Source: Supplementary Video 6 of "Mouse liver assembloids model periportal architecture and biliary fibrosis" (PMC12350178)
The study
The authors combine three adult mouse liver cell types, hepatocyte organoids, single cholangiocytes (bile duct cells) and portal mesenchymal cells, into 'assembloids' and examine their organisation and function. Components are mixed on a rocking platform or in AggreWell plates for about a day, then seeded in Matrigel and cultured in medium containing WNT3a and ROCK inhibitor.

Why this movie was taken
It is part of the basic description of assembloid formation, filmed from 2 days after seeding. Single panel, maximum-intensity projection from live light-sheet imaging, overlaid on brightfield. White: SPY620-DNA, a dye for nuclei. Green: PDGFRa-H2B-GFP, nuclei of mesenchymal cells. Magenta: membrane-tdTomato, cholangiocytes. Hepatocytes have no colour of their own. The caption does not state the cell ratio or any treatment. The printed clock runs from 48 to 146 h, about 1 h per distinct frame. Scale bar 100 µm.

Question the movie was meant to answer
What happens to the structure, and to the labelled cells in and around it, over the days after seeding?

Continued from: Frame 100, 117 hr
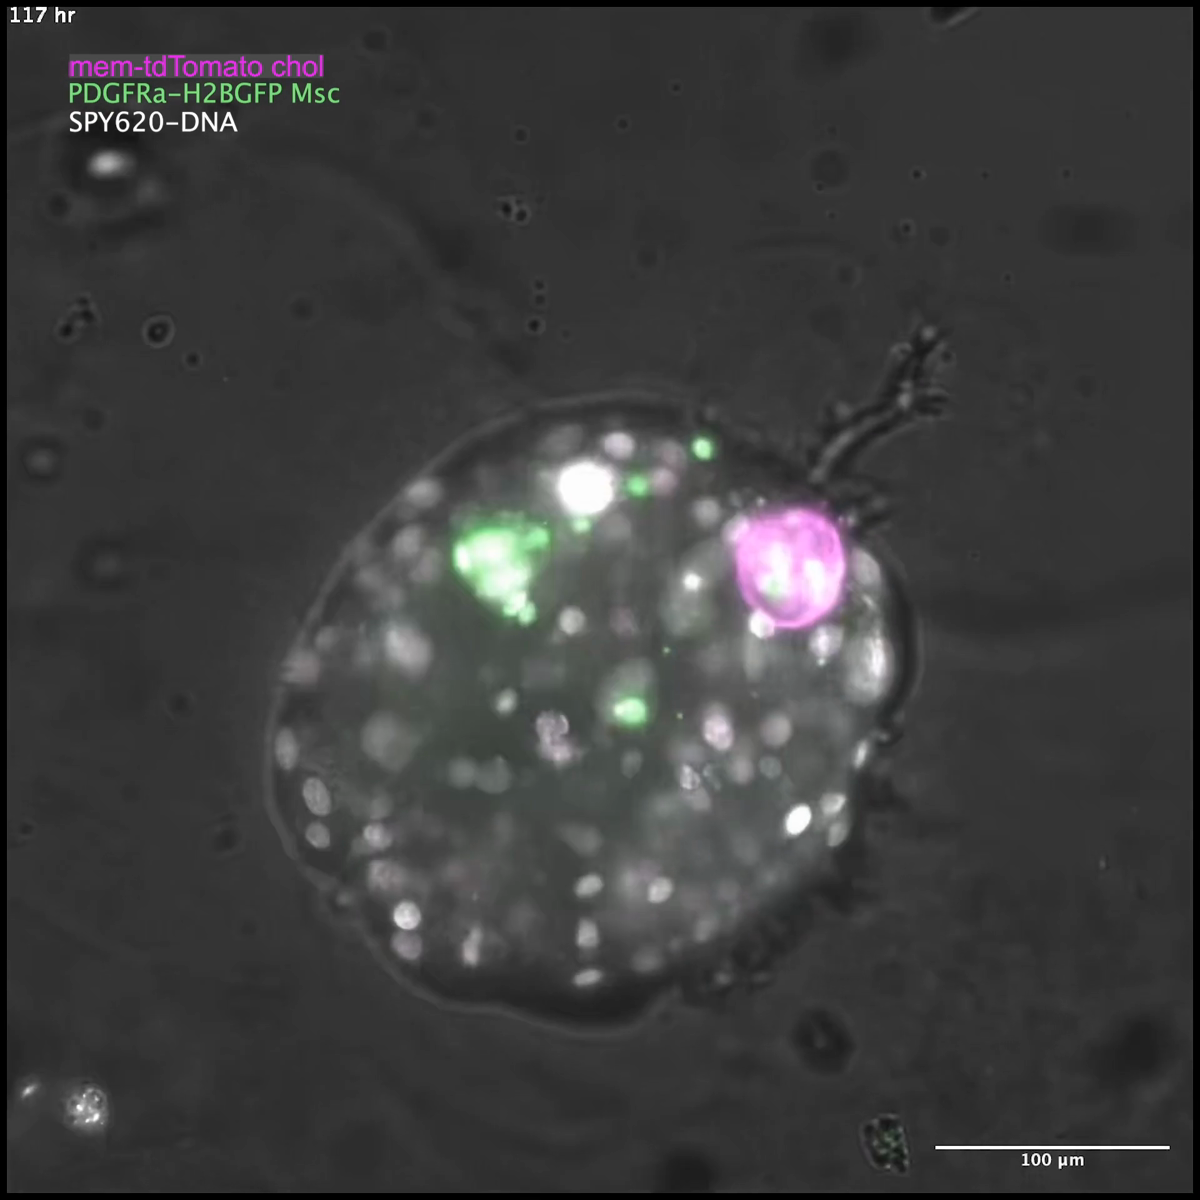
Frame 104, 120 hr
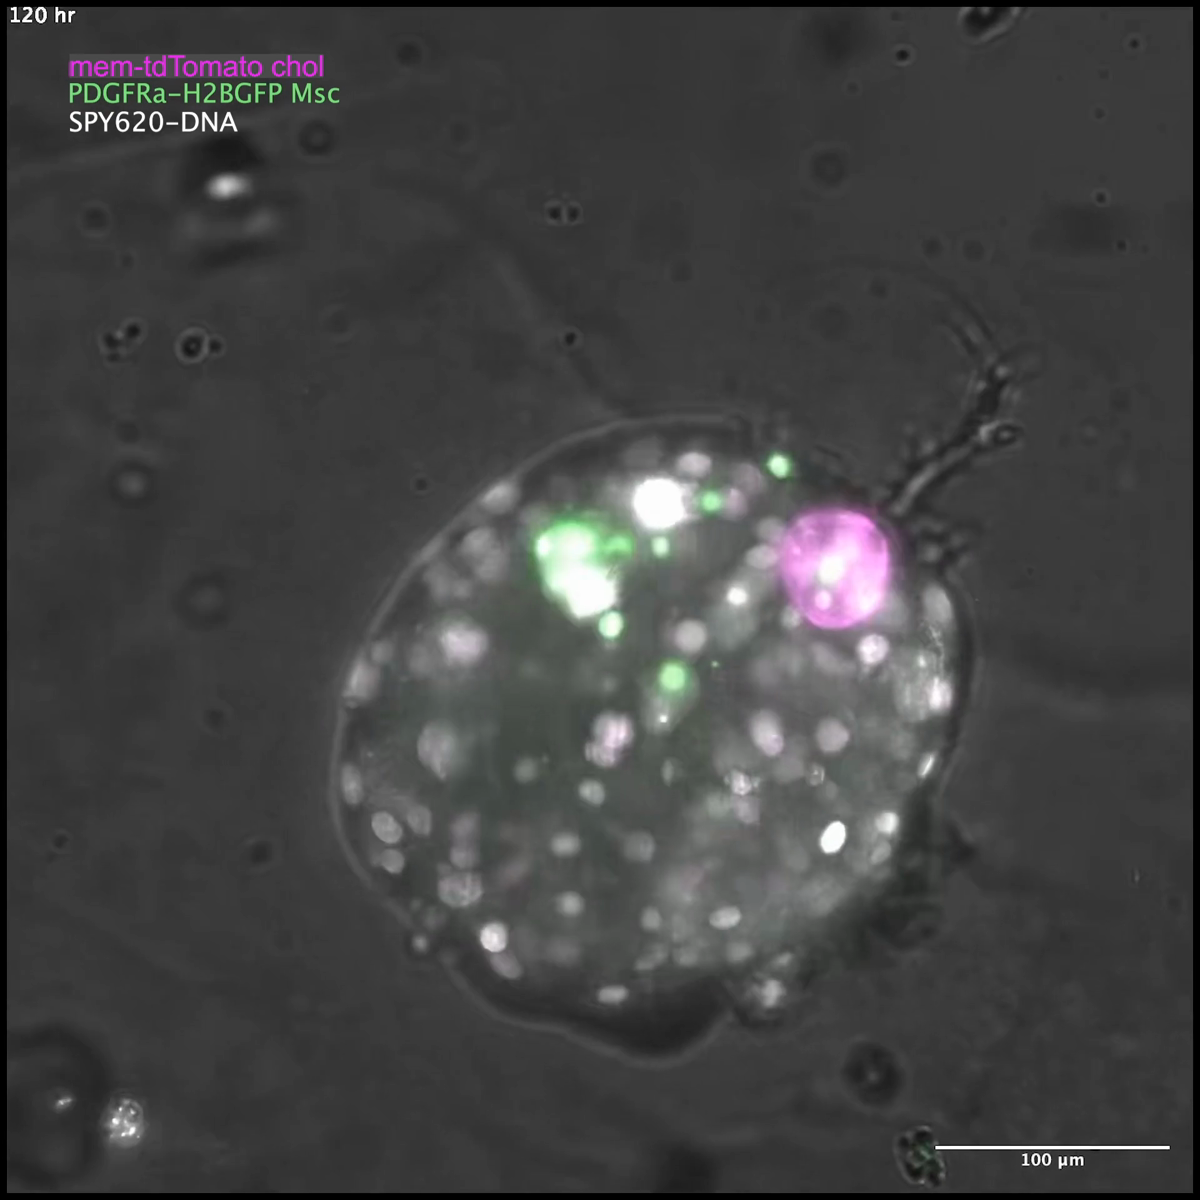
A cell in the assembloid's interior appears to divide, the first convincing division I have seen here. A dim, broad DNA signal at 118 h gives way by 119 h to two compact, bar-like chromatin bodies about 25 µm apart. By 120 h one is rounder and the other dimmer, as expected for daughter nuclei leaving telophase. With no tdTomato or GFP, it is probably a hepatocyte; rolling could still have paired unrelated nuclei. The assembloid does not visibly grow.

SPY620-DNA signal rises abruptly in the mesenchymal clump's lower part between 119 and 120 h, perhaps from chromatin condensation in dying cells or a shift in depth. A separate GFP-positive body lies just beyond it.

The outer process sends out fine new filaments, roughly 40 µm long, which weakens the degeneration reading. On the lower flank, a DNA-positive, granular body emerges beside the spiky projections, so cells, perhaps being shed, are present there. The cholangiocytes stay rounded and similar in size while their internal tdTomato pattern shifts, fitting rotation more than duct formation.

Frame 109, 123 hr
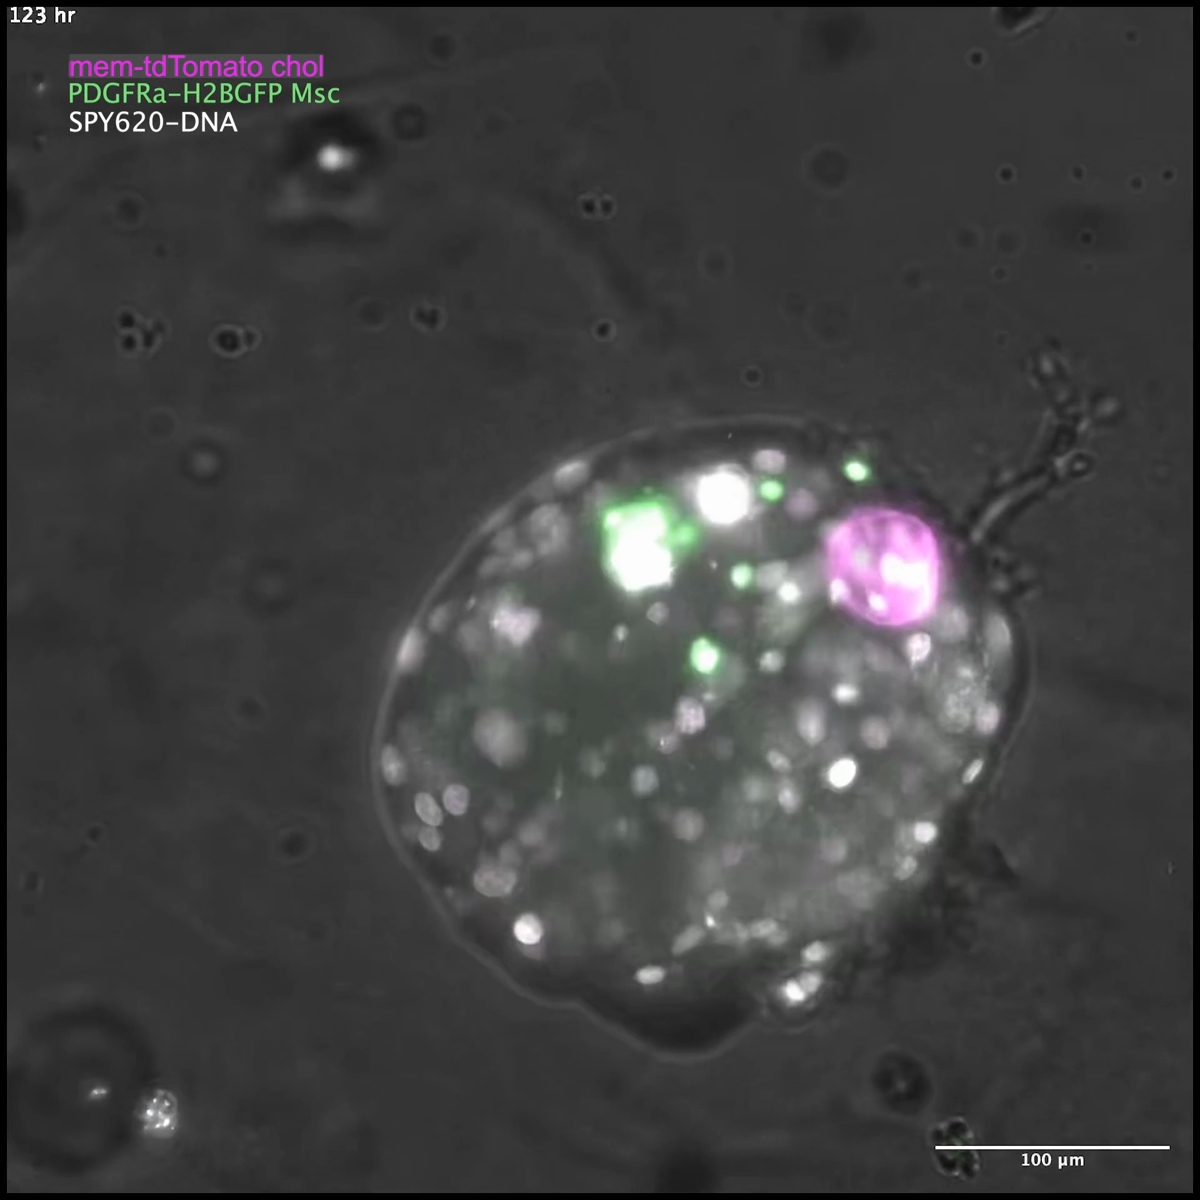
The assembloid rolls inside its gel, and this probably explains most of the apparent mesenchymal movement. After gel drift is discounted, one PDGFRa-H2B-GFP body shifts 30 µm or so from the clump's edge and overlaps a second GFP body by 123 h, while another moves in parallel away from the DNA-bright body. A DNA-bright nucleus lower down shifts a similar distance in roughly the opposite direction, as expected for opposite faces of a turning sphere. This weakens my departing-cell reading, although crawling could contribute.

The clump's raised SPY620-DNA signal persists and spreads, so it was no brief flicker; cell death remains possible. DNA signal also intensifies within the still-rounded cholangiocyte cluster from 122 h, through condensed chromatin or nuclei rotating into view.

One interior nucleus looks compact and split at 122 h but dim by 123 h, a possible mitosis without clear daughters. The outer process keeps its shaft but loses its fine filaments by 121 h, so those were short-lived probes, and its tips become blunt and beaded. The hepatocyte mass does not measurably grow.

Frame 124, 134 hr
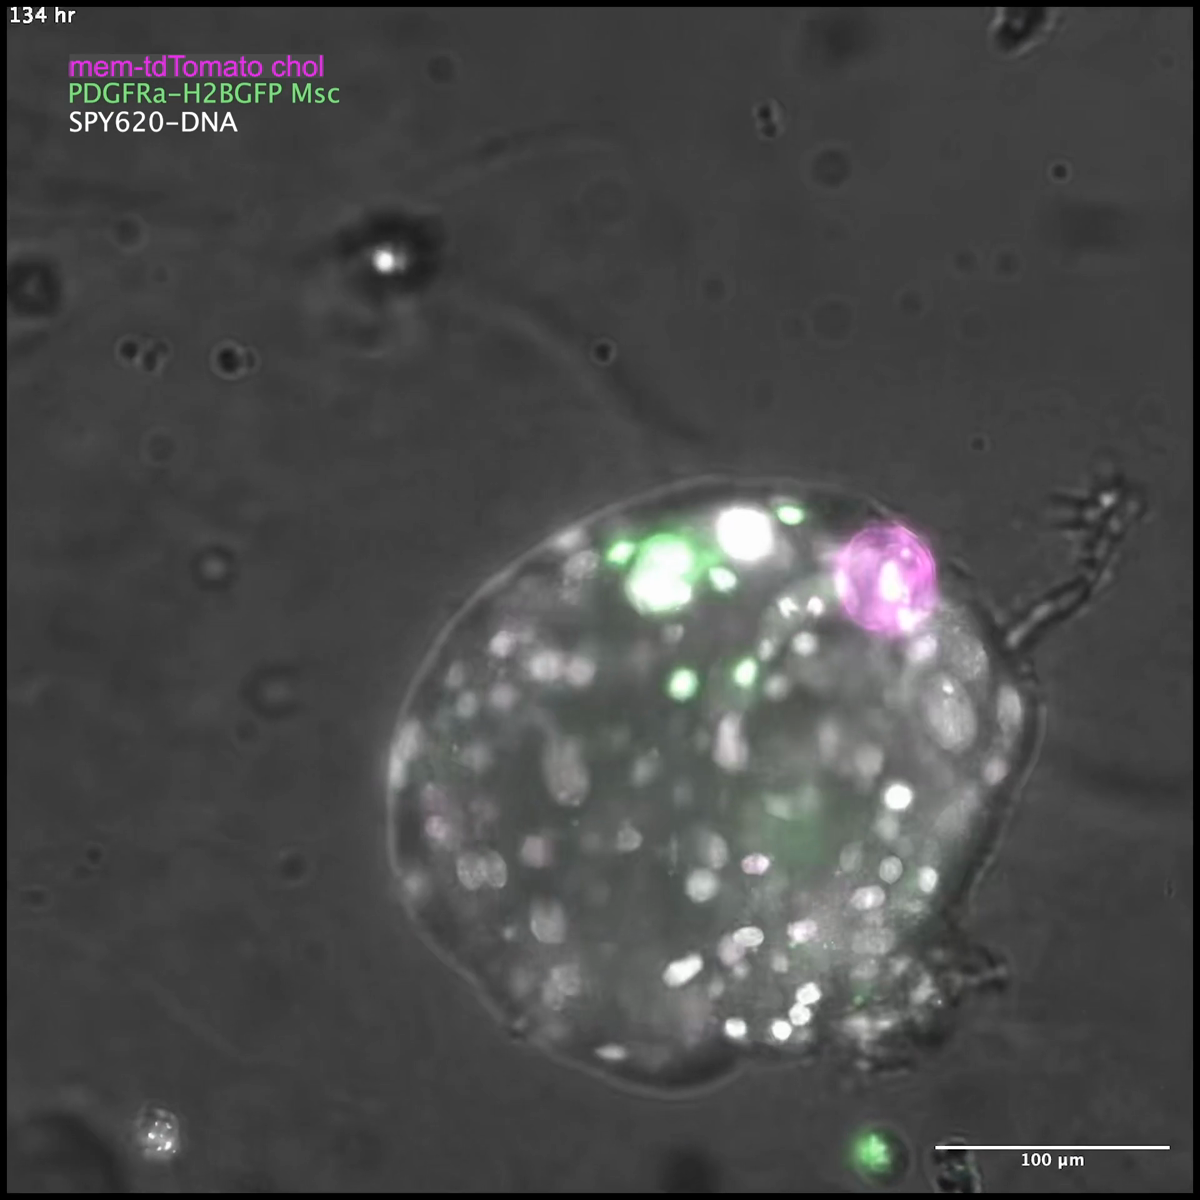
The mesenchymal cells inside the assembloid move independently, so rolling, which I favoured in the last note, is not enough. Between 130 and 134 h the DNA-bright body and a neighbouring elongated nucleus barely shift relative to the mesenchymal clump, yet one PDGFRa-H2B-GFP body closes about 20 µm on it. The central GFP pair, overlapping or touching until about 131 h, separates to about 25 µm, and another body emerges on the clump's far side. Crawling is likely, with local exchange around the clump rather than simple dispersal; depth motion could still contribute.

The cholangiocytes remain a rounded cluster that narrows only briefly, from about 49 µm at 130 h to 43 µm at 132 h, and has mostly recovered by 134 h. A flattened GFP nucleus beside them vanishes at the same time, favouring changed depth over collapse. No duct appears.

The hepatocytes smooth their lower lobe without growing. On the lower flank, compact nuclei and granular DNA become more prominent, consistent with cell death and shedding or rolling. The outer process stays anchored and regains side branches, so it is still alive.

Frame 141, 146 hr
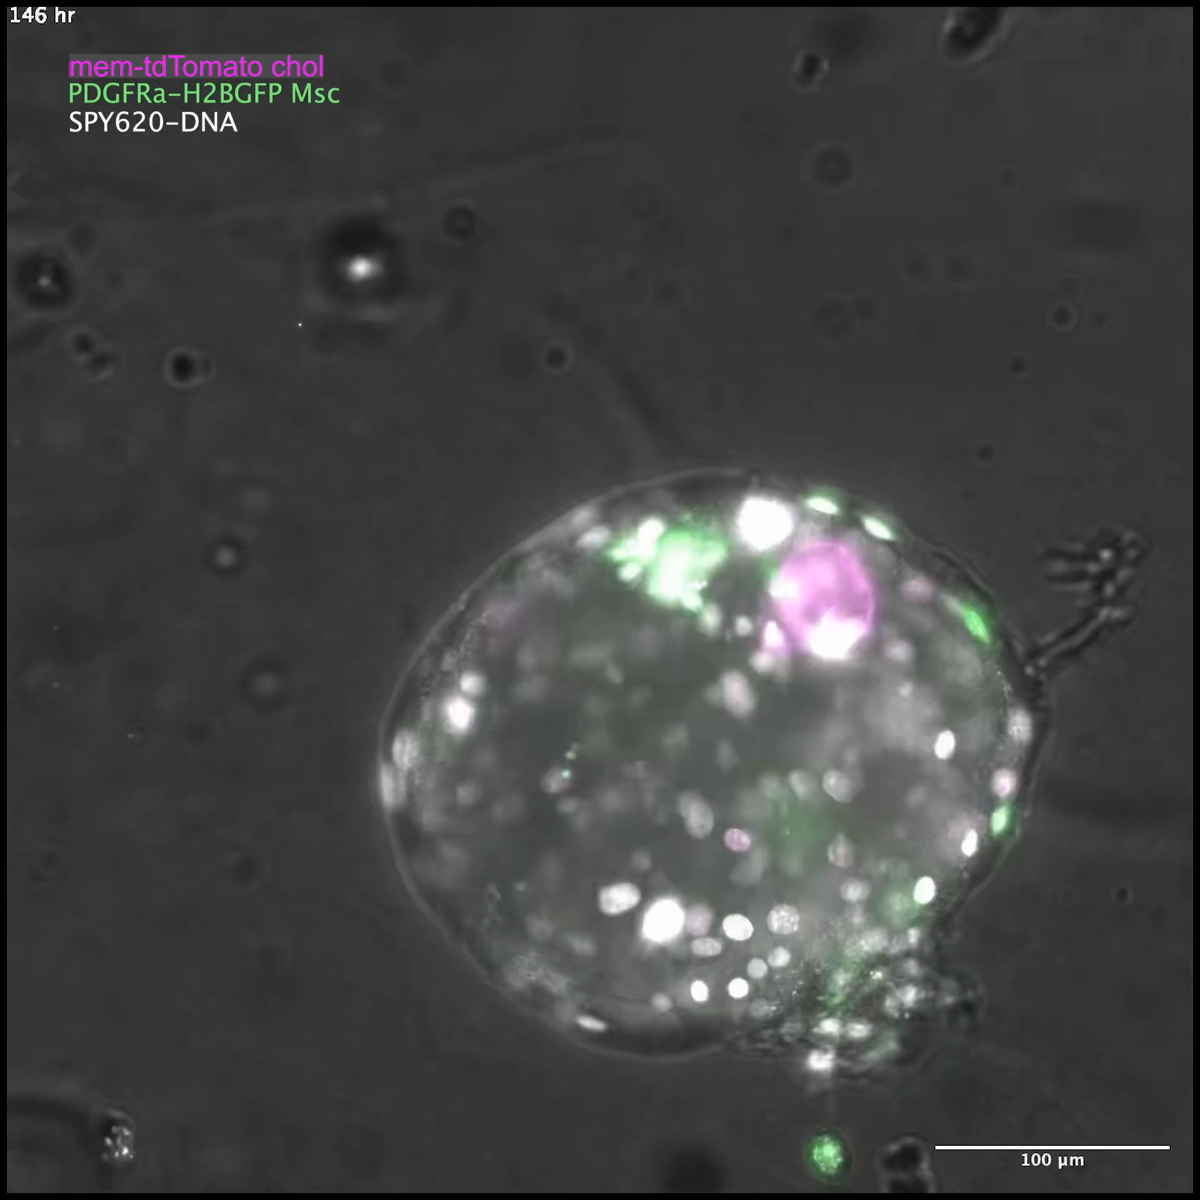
The cholangiocyte cluster behaves like a hollow cyst here, swelling slowly and then collapsing abruptly. Its tdTomato membrane widens from about 45 to 55 by 70 µm by 143 h while the signal thins, and within the next hour its projected area falls by almost a third. Mean tdTomato rises as the body shrinks but the summed signal stays the same, so the marker is concentrated rather than lost from depth. Fluid secretion followed by leakage would explain this; biliary organoids can swell by secretion [PMC9171199]. Collapse triggered by mesenchymal contact, known for ductal organoids [PMC8577825], is another possibility, since PDGFRa-H2B-GFP nuclei lie alongside. By 146 h the cyst is about 45-50 µm across, has a dense DNA signal on its inner side, and lies 20-30 µm nearer the mesenchymal clump and off the contour.

From 138 h, flattened PDGFRa-H2B-GFP nuclei appear along the flank, and by 146 h several lie tangential to the surface, outside the cholangiocytes. Mesenchyme is probably spreading as a thin outer layer, although rolling may reveal some cells. The two central GFP bodies join or overlap the clump, which becomes irregular, so exchange runs inward too.

The last cleft smooths without clear growth, and granular material with GFP accumulates on the lower flank, fitting shedding. All three populations end in one body, but without an evident duct network.

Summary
The assembloid gathers its partners mainly by capturing pre-formed clusters, with little growth. At 48 h, hepatocytes form a lobed mass holding a few cholangiocytes and mesenchymal cells, some of the latter deep, while a cholangiocyte cluster and a mesenchymal clump lie outside in the gel. From 62 h a mesenchymal process extends from the surface, a PDGFRa-H2B-GFP nucleus enters it by 72 h, and it reaches about 60 µm from the surface nucleus by 86 h. It stays anchored to the end. The clump docks by about 93 h and the cholangiocytes by 100 h; both then lie within the contour, and tdTomato-negative tissue extends along the cholangiocytes' outer flank by 117 h. Adhesion probably holds them. The two captured clusters also converge, from about 260 µm apart at 100 h to 140 µm at 114 h and 68 µm at 146 h in projection. Meanwhile the clefts smooth and the whole body rolls. By 146 h, flattened mesenchymal nuclei line one flank and granular DNA-positive material gathers below. The assembloid's diameter changes by about 10% at most.

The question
The movie answers this partly. Separate populations come together into one rounder body: the external clusters are apart at 48 and 65 h, the mesenchymal clump is docked at 97 h, both lie within the outline at 114 h, and they remain there at 146 h. Shared motion during rolling supports real attachment. Mesenchyme ends in three places: an inner clump, the surface and an outer process. The cholangiocytes stay compact, without an evident duct network, and the original embedded tdTomato patches fade by 97 h, perhaps only through depth. Projection and rolling leave true enclosure and the convergence unproven, since the clusters could lie on opposite faces. Bile canaliculi are unmarked. Capture is not inevitable: in the companion recording (Video 7) a cholangiocyte cyst stays free in the gel for the same 97 h.

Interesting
First, the cholangiocytes approach as the mesenchymal process stays extended, and particles travel with them (96-100 h). Cells may be deforming the matrix and drawing clusters in, but settling could do the same. Confidence is moderate for matrix-borne motion, low for traction. Test with beads throughout the gel, a cell-free control, and blebbistatin or ROCK inhibitor washout.

Second, the cholangiocyte body swells to about 55 by 70 µm by 143 h, then loses almost a third of its projected area within an hour while its summed tdTomato is unchanged. This fits fluid secretion followed by leakage. The free cyst in Video 7 also swells and shrinks, but grows roughly fourfold in projected area, whereas this one, with mesenchymal nuclei beside it, ends no larger than it began. In other work mesenchymal contact halts ductal growth and can collapse organoids [PMC8577825]. Confidence is moderate for collapse, low for its cause. Test with full 3D volumes, a lumen dye, forskolin or CFTR inhibition, and cysts with and without mesenchyme.

Third, a DNA-positive, GFP-negative body follows the GFP-positive nucleus along the outer process (84-97 h). It could be mesenchyme with low PDGFRa, or another cell type using the track. Confidence is high that two DNA-positive bodies are present, low on identity. Test with constitutive lineage labels and staining for mesenchymal and hepatocyte markers.

